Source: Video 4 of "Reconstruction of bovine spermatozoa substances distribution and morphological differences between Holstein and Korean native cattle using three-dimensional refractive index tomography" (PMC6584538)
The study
The authors use a commercial holotomography microscope (HT-1H, Tomocube), which measures refractive index by laser interferometry from many illumination angles, to image unstained bovine, porcine and mouse sperm and to compare sperm of Holstein and Korean native cattle.

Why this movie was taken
It is one of six movies showing that the instrument can continuously monitor live sperm. The species is not given for this file; it is probably bovine, as in Video 1 of the series. The bull sperm were frozen semen, Percoll-separated, washed and placed in a drop of PBS on glass. There is no dye or fluorescent marker. The single grey panel appears to be a screen recording of the instrument's live view; fine stripes are probably interference fringes. The yellow disc with an arrow is the mouse pointer, the small central cross is an overlay, and the toolbar in the first frame belongs to the recording software; none is part of the sample. No scale bar, clock or frame interval is given.

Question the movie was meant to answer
How, if at all, do the sperm in view move over the recording?

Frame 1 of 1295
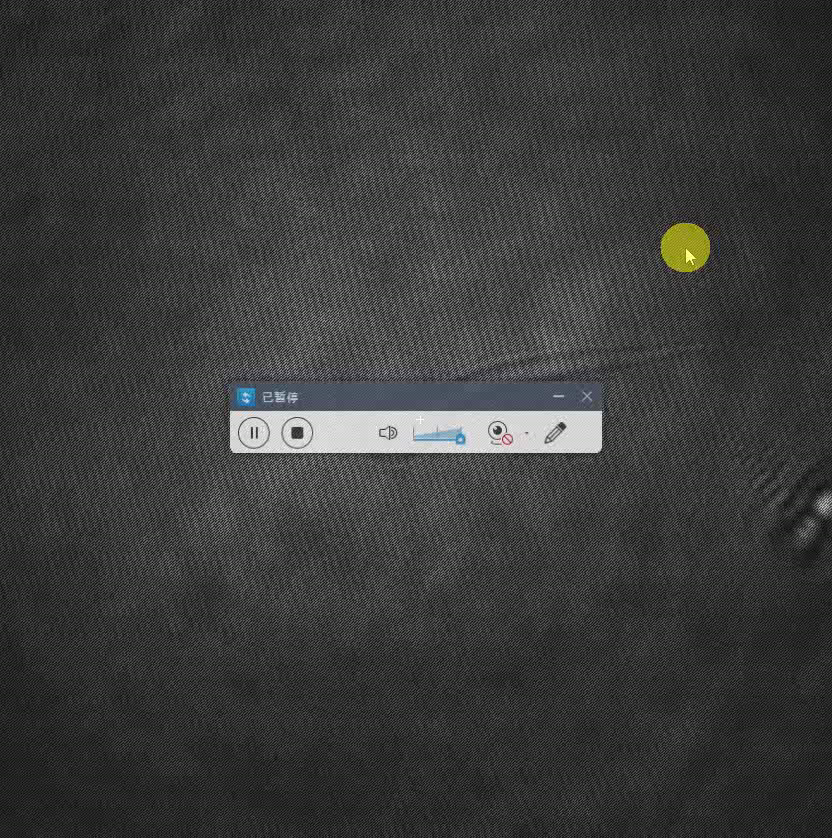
Each mammalian sperm is a motor built to carry a genome: a flat head packed with condensed chromatin and capped by the acrosome, a midpiece wrapped in mitochondria, and a long tail around a 9+2 axoneme. In swimming sperm generally, dynein arms burn ATP to slide neighbouring microtubule doublets, and because the sliding is restrained it becomes bending waves that push the cell forward. These cells carry no dye, so contrast comes from refractive index; the protein-dense head delays light strongly, the thin tail only weakly. The movie asks whether these sperm, probably bovine, still beat and travel. If they are thawed bull sperm in PBS, cryodamage to membranes and mitochondria, and a medium without energy substrate, calcium or bicarbonate, could limit their motility, and heads or tails may stick to glass.

At this moment one cell probably lies mid-field, mostly behind the recorder's toolbar: a faint, slender, gently curved line emerging from it fits a flagellum, though its head cannot be seen. A compact, strongly refracting body with diffraction ripples at the edge of the field may be another sperm's head, out of focus, or debris. A single frame cannot show whether either is beating, drifting or immotile.

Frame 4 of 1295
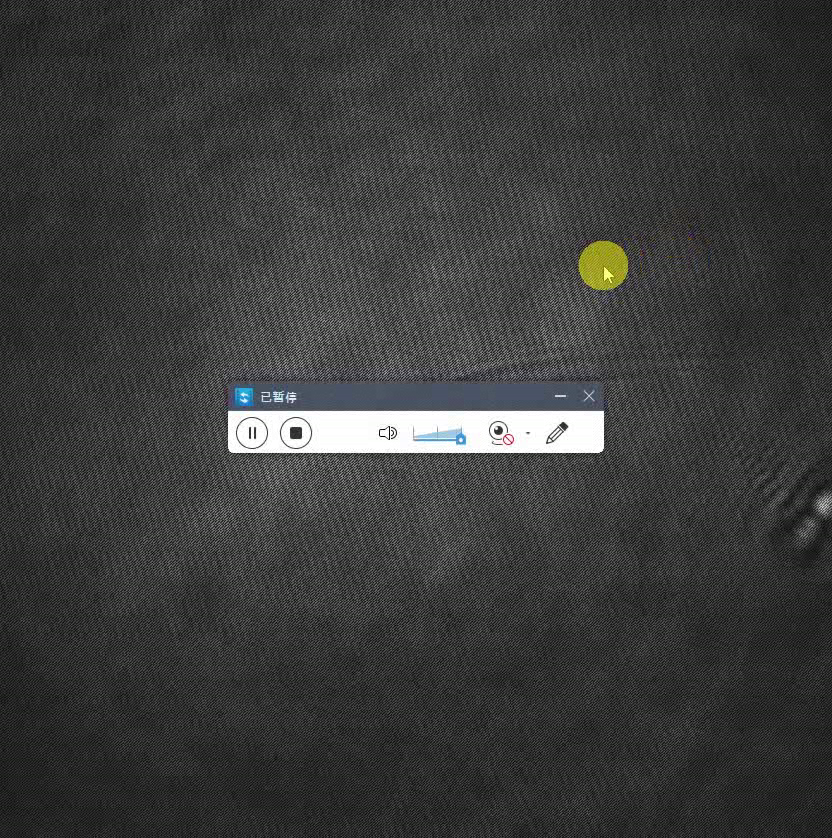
The mid-field sperm may be bending its tail, the first hint that its axoneme is still working. The part of the flagellum nearest the hidden head keeps its place and slope, while the faint distal part, which rose away from the head before, now looks flatter and is harder to trace. If real, a bend confined to the far tail would fit dynein-driven sliding in a cell whose head is held or moving little. However, the line barely exceeds the fringe background, so a small change in focus or video compression could also produce this, and passive flexing in the fluid is possible. One change cannot establish a repeating beat.

The strongly refracting body at the edge stays in place with the same ripples, so it shows no swimming or drift over these few frames. That would suit an attached or immotile sperm, or debris, but the interval is too short to tell.

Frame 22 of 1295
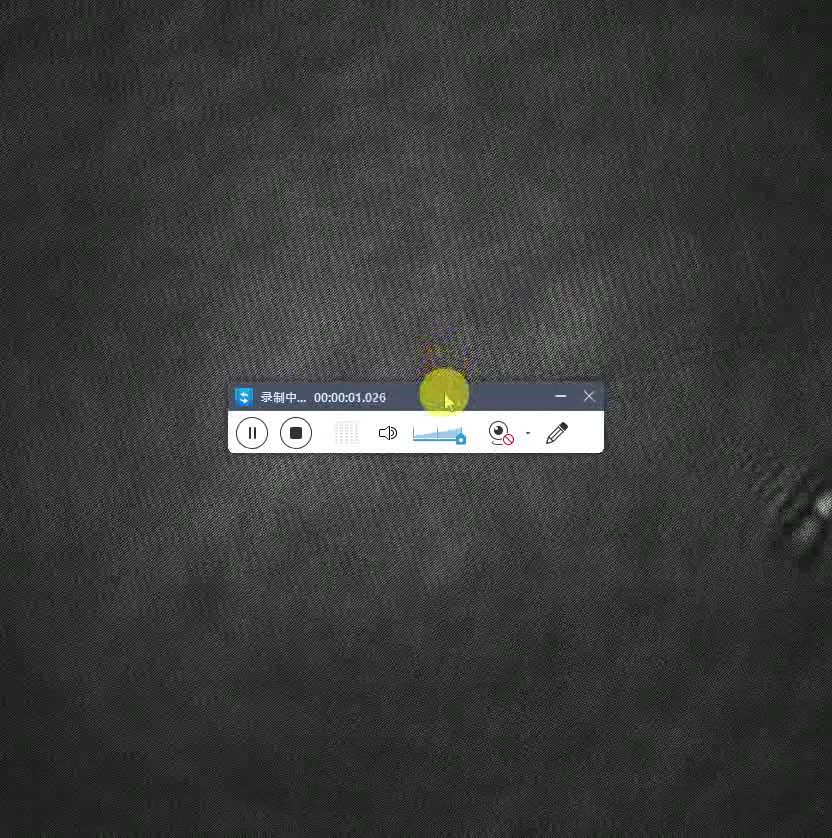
The mid-field sperm is moving its tail, or its whole body: the flagellum, visible at the start, slides down and out of view within about one second. Its line first comes to lie closer to the toolbar, then emerges farther along it with the outer part still rising, and by the end cannot be traced. Passive flexing seems less likely for a shift this large, so dynein-driven bending is probable, though drift of the whole cell or a tilt of the tail out of focus would look similar. This weakens my earlier idea that only the far tail moved around a held base, because the part nearest the hidden head has shifted too. There is no return stroke, so a repeating beat or forward swimming is not yet shown. The recorder's clock steps from 0.51 to 1.03 seconds over about twelve frames, so there are roughly 20 frames per second, too few to follow a fast beat.

The refractile body at the edge holds its position, so the motion is not a drift of the entire field. If it is a sperm head, it is probably attached or immotile.

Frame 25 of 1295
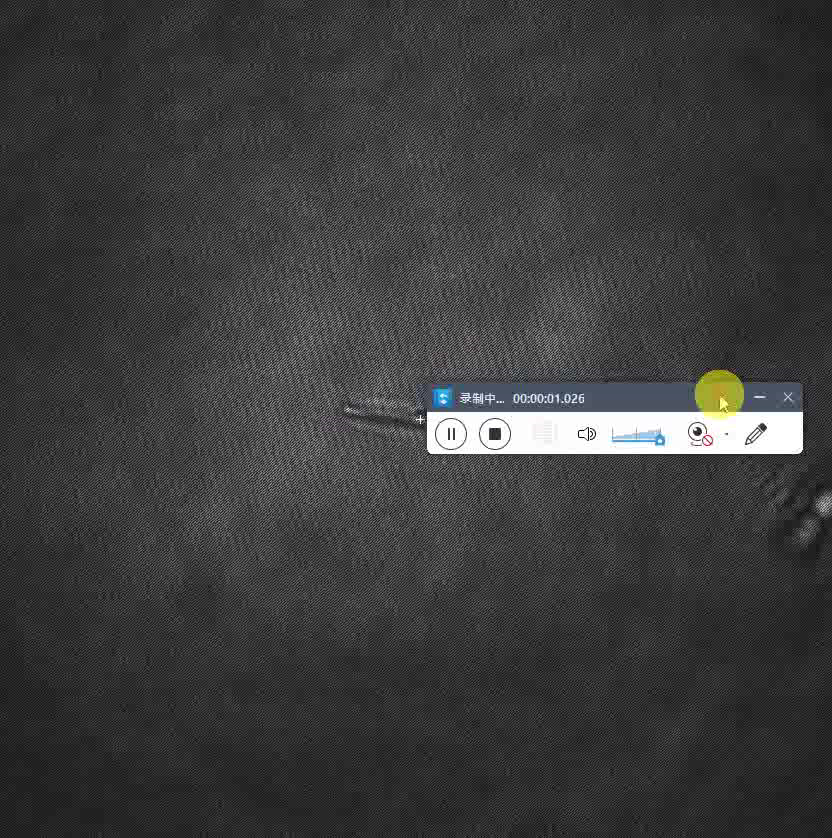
The mid-field sperm now shows what is probably its head, uncovered by the toolbar sliding aside rather than carried into view by swimming. A short, nearly straight body, bounded by paired light and dark edges and ending in a bright tip, fits a bull sperm's flattened head seen edge-on: condensed chromatin makes it refract far more strongly than the tail. The midpiece is a weaker alternative, because the object ends bluntly on its free side. If this is the head, the flagellum trails from its other end, still behind the toolbar, consistent with the line in the earlier notes.

Whether the axoneme is beating remains open. A faint dark line along the toolbar's upper edge could be part of the tail, but could equally be the toolbar's shadow. The recorder's clock has not advanced, so no speed can be read. The refractile body at the edge keeps its place, still suggesting an attached or immotile cell, or debris.

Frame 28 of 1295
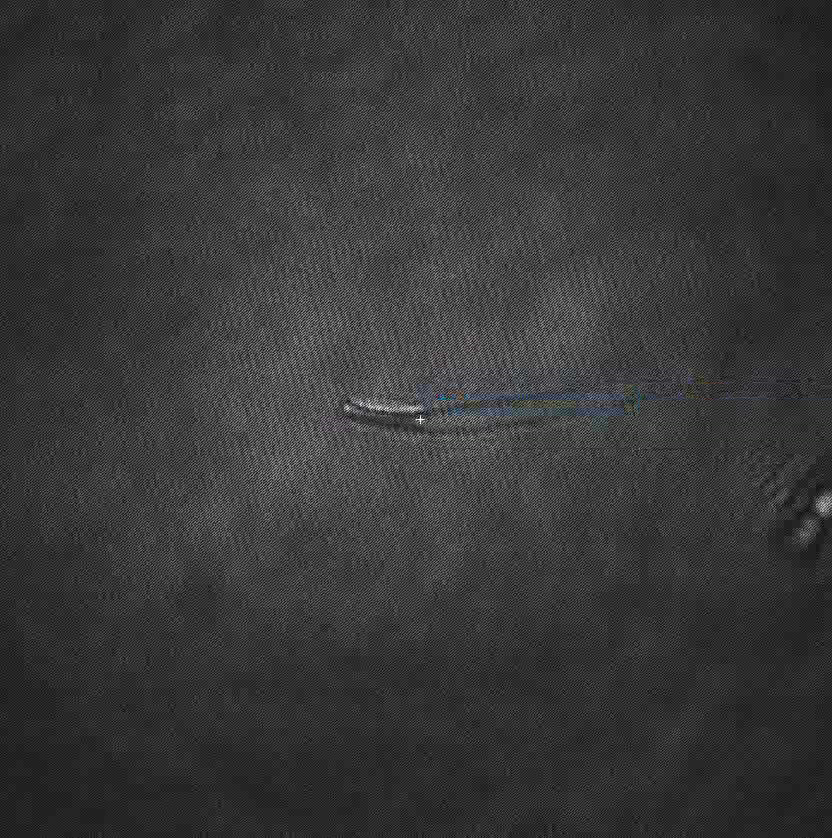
The mid-field sperm now shows head and flagellum as one continuous cell, since the toolbar that hid the tail has closed. The dark line along the head's lower side runs on into a slender tail that sweeps away in one shallow arc, as expected of an axoneme held in a long bend. Its outer part is still masked by compression residue. The head's free tip has not moved, so there is no forward swimming over these few frames, although the interval is very short.

The head itself has changed: a strong bright band now runs along its upper side, where there was only a thin edge before. In swimming bull sperm, the flat head flashes as it rolls, so a small roll is possible, but a slight focus shift would look the same. The band stops where the toolbar's edge was, so it does not give the head's true length.

The refractile body at the edge is unchanged.

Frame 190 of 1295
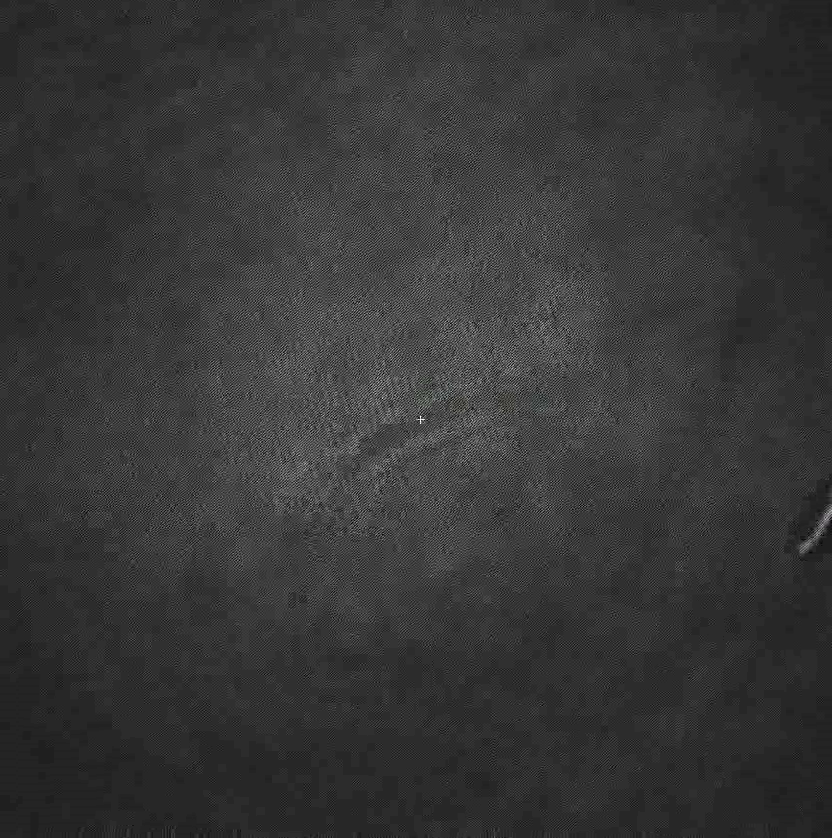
The mid-field sperm rolls and swings its head, but it makes little headway. Its head, edge-on before, turns to show a broad oval with the tail leaving its narrower end, then tilts back toward its edge. This favours rolling over the focus shift I considered earlier. The tail first slopes down from the head in a bowl-shaped arc, looks nearly straight as the head narrows, then arches the opposite way. Dynein-driven bending could do this, but so could a fixed bend in the head's plane carried round by the roll, because such a bend looks straight when the head is edge-on. Over the first four seconds or so the head's tip shifts by only about half a head length before it blurs, far less than a progressive bull sperm would usually cover. Weak beating or a loose tether could explain that.

The cell then fades into broad diffraction bands, starting before the edge body changes, so it probably tilts or moves in depth. The edge body later sharpens into a slender, curved rod without leaving its place, suggesting refocusing and a sperm head edge-on, or perhaps a midpiece. Refocusing would add to the mid-field blur, so this fading cannot be read as the cell swimming away.

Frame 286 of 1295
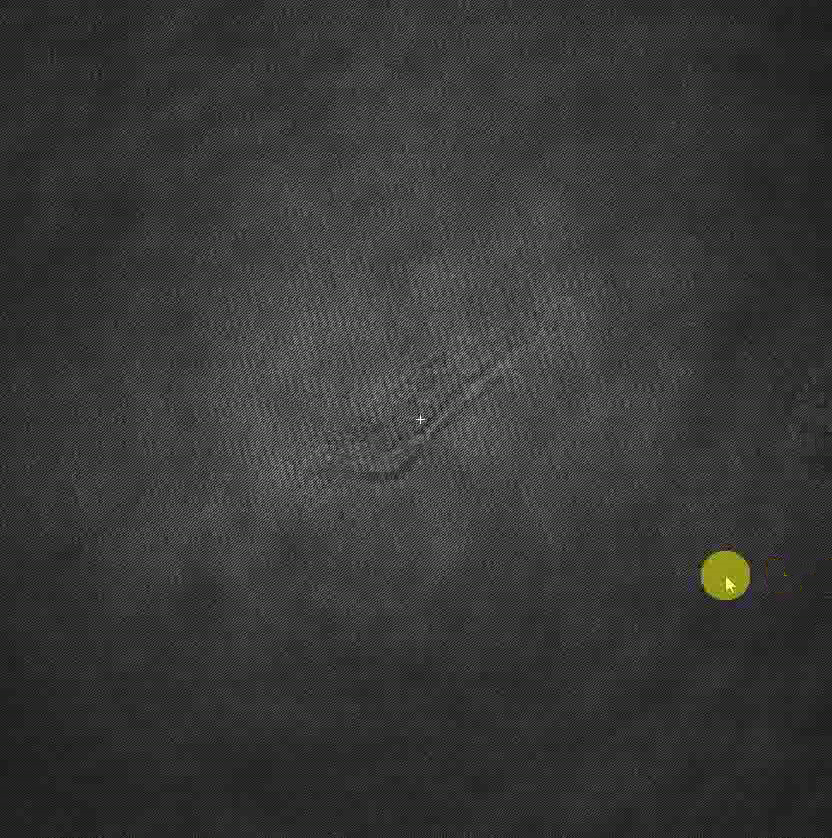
The mid-field sperm stays in the area, with no sign of swimming off. As its thin line sharpens again, the edge body blurs back into ripples, so the two lie at different depths and refocusing explains much of the earlier fade.

What is probably the flagellum first forms a shallow dome-shaped arc and then straightens. Toward the end its lower end carries a short, more strongly refracting piece set at an angle to the tail; this is probably the head coming back into focus, so the kink is the neck and not a new tail bend. Straightening could be dynein relaxing or redirecting the bend, but a roll that turns a curved tail edge-on would look the same, and no regular beat is established.

Midway, the sperm and the edge body shift together in the same direction by a similar amount; later the sperm shifts toward the edge body's side as that body leaves view. Stage movement or bulk drift explains these displacements better than propulsion, so they say nothing against the edge body being immotile.

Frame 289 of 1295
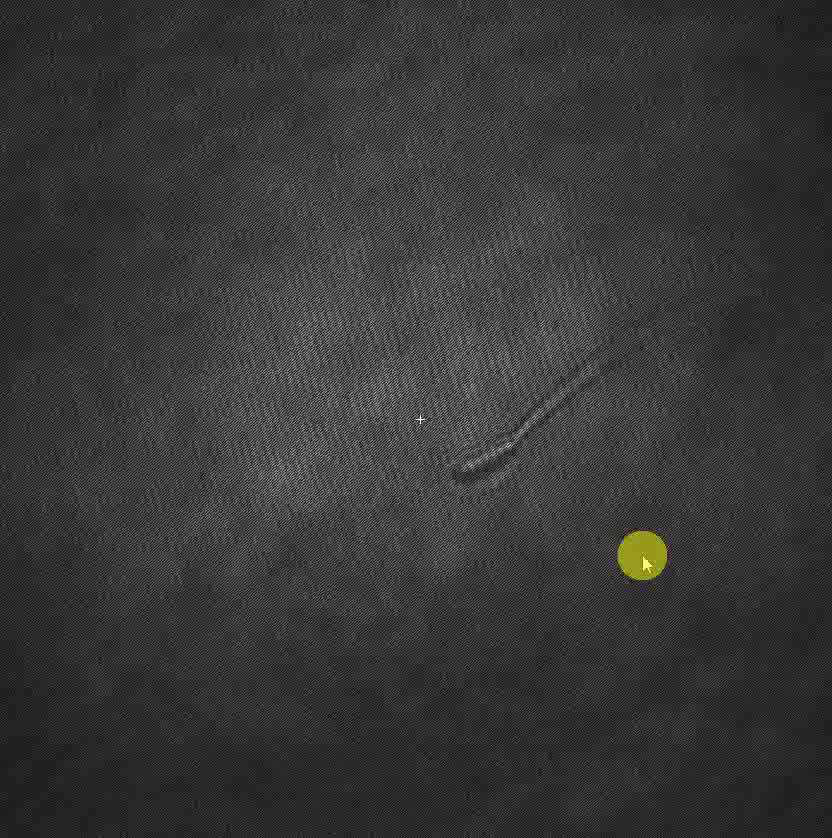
The mid-field sperm is carried sideways, not swimming. Between neighbouring frames the whole cell jumps by more than a head length toward its tail side, then stays put, while the edge body's last ripples disappear from view. A sperm's beat normally pushes it head first, so stage movement is the better explanation.

Sharper focus shows the cell's layout: a short, strongly refracting rod fits the compact head seen edge-on, joined at a shallow angle to a nearly straight tail. The tail's thicker stretch next to the head is probably the midpiece, where mitochondria wrap the axoneme; beyond it, the tail fades, probably because it is thinner and tilts out of focus.

The angle at the neck confirms that the kink seen as the cell came into focus was the head meeting the tail. With no clear change in tail shape once sharp, beating remains unproven here.

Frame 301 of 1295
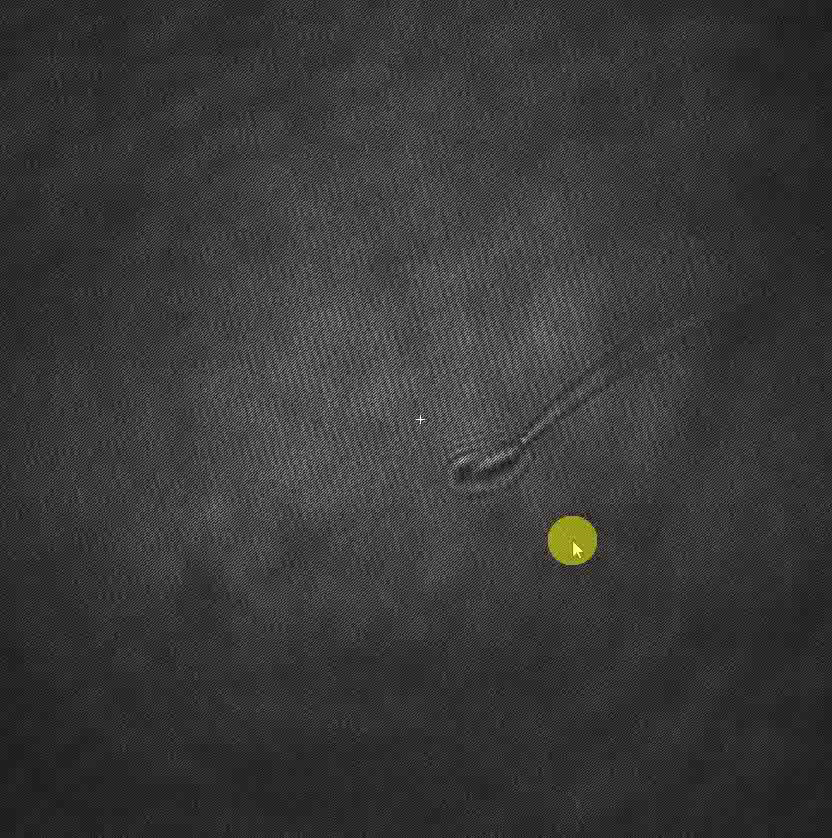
The mid-field sperm is turning about its long axis without going anywhere. Its head, a narrow rod seen edge-on, widens into an oval outlined by diffraction fringes, as a flat bull-type head would if it rolled partway toward its broad face. A focus change may add to the fringes, but the neck stays narrow and the adjoining tail stays thin, so defocus alone is a poorer explanation. The head's front and neck remain almost in place, so the roll produces no net swimming here.

The tail turns with it, ending as a shallow arc that can be followed over a longer stretch, with its outer part lying flatter. Its fading on the way is probably incomplete redrawing of the recorded picture, not a swing through depth. Three-dimensional bending by dynein could turn the head, and in freely swimming bull sperm a helical tail wave does rotate the whole cell (PMC4667638). Passive rotation is also possible, and no repeated stroke is visible. A tether or weak thrust could explain why the cell stays put.

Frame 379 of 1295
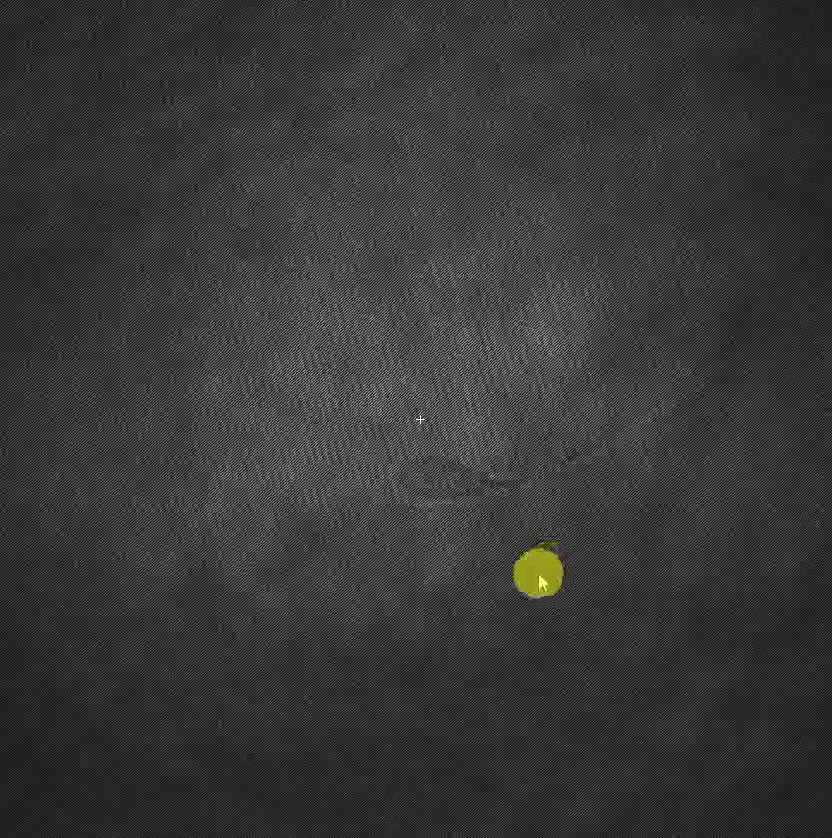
The mid-field sperm keeps rolling and turning slowly while its head creeps forward by about half a head length. The head goes from a narrow, tilted oval to a broad, level one, and the tail next to the neck flattens along with it. Stage movement cannot rotate a cell, so a weak beat probably turns it, although passive tumbling or drift remains possible.

The flagellum also changes shape: its outer part first lay flatter than its base, but now the base is nearly level and the outer part rises, so the curvature appears reversed. Dynein sliding doublets on the other side of the axoneme would do this. The reversal comes as the head turns from its edge to its broad face, however, so a fixed bend carried round by the roll is at least as likely, and the faint trace is partly compression residue.

The head's fading need not mean damage: seen broad face-on, it is thin along the light path, and a transparent cell nearing exact focus loses contrast. No regular beat is shown, and the small advance is not progressive swimming.

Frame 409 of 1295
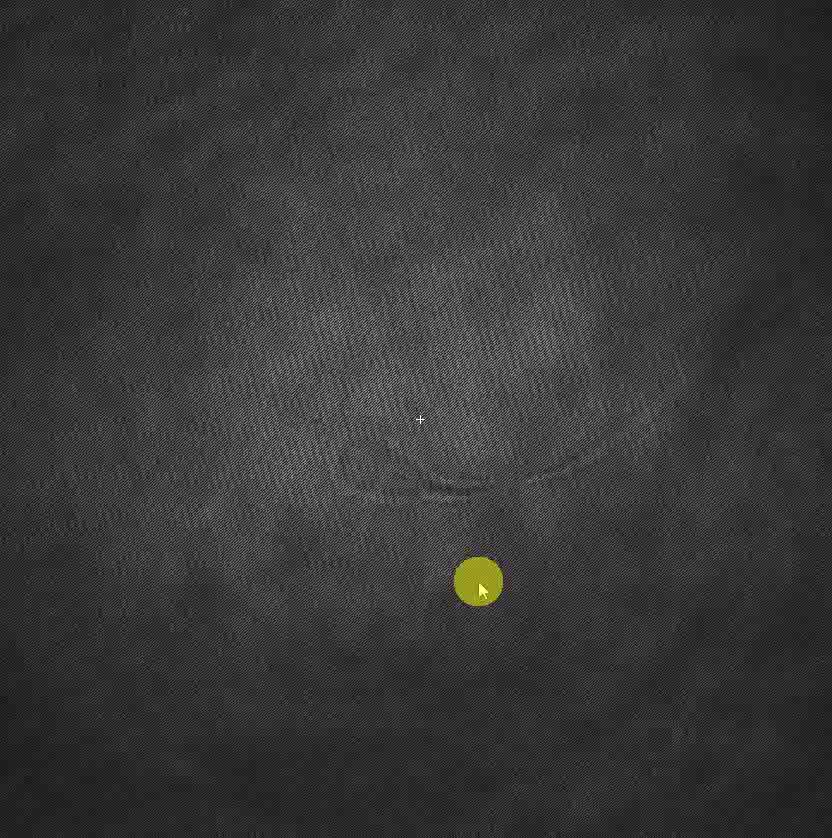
The mid-field sperm advances head first by about two-thirds of a head length, its clearest forward displacement so far, but in one brief step with little movement before or after. The neck moves with the head, roughly along the cell's long axis, as a propulsive tail would push it. A stage shift or drift could do the same, and with the edge body gone there is no independent reference.

Shape change is better evidence of activity. The head's front lifts relative to the neck while the tail just behind it settles lower, so head, neck and tail now form one deeper bowl-shaped arc. Translation alone cannot do this; dynein sliding doublets could, although tilt of an already bent cell might mimic it. The bend keeps the same direction throughout, so no return stroke is shown.

The head stays broad, so this movement comes without a visible full roll. Its fading outline still fits a thin, face-on head near focus.

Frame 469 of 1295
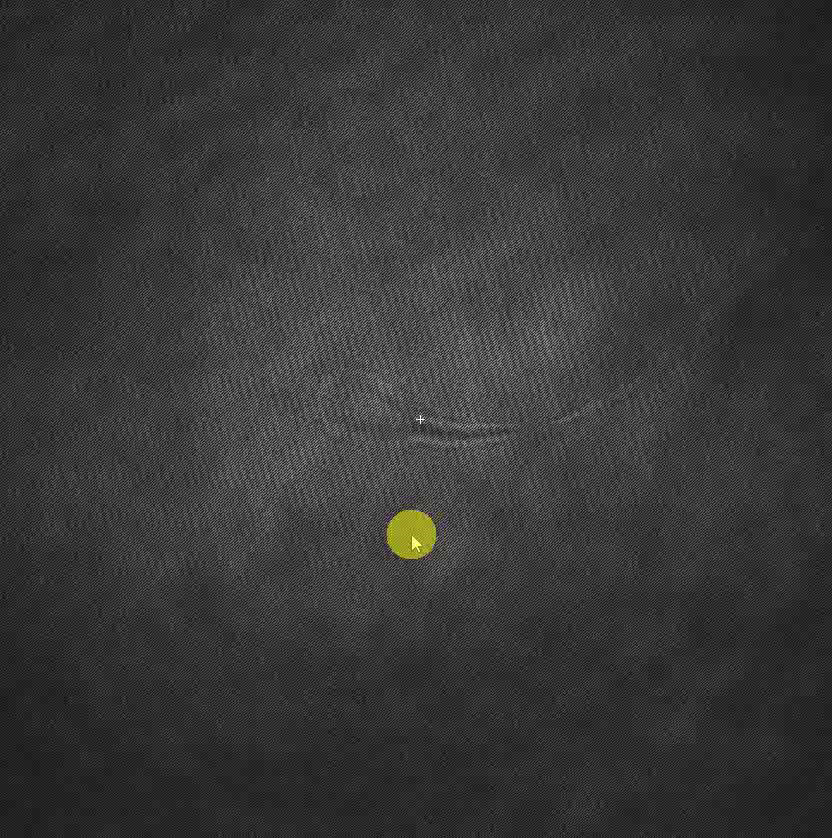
The mid-field sperm is again carried rather than swimming. Its long axis stays nearly level while the whole cell jumps sideways, by a bit more than half a head length, then rests with its neck at the centre of view. A tail pushes mainly along the head-to-tail axis, so an operator centring the cell by moving the stage is the likelier cause. This also weakens my last note: that brief head-first step could have been a stage shift too.

What the cell itself shows is modest. The head stays broad, fading and returning without a clear roll, and the shallow bowl-shaped bend persists. The strongly refracting stretch behind the neck becomes longer and sharper, about as long as the head; it is probably the mitochondria-wrapped midpiece coming level with the focal plane. The thinner tail beyond it briefly looks flatter, then rises again, but it is too faint to count as a return stroke. A weakly active or stiff axoneme both remain possible.

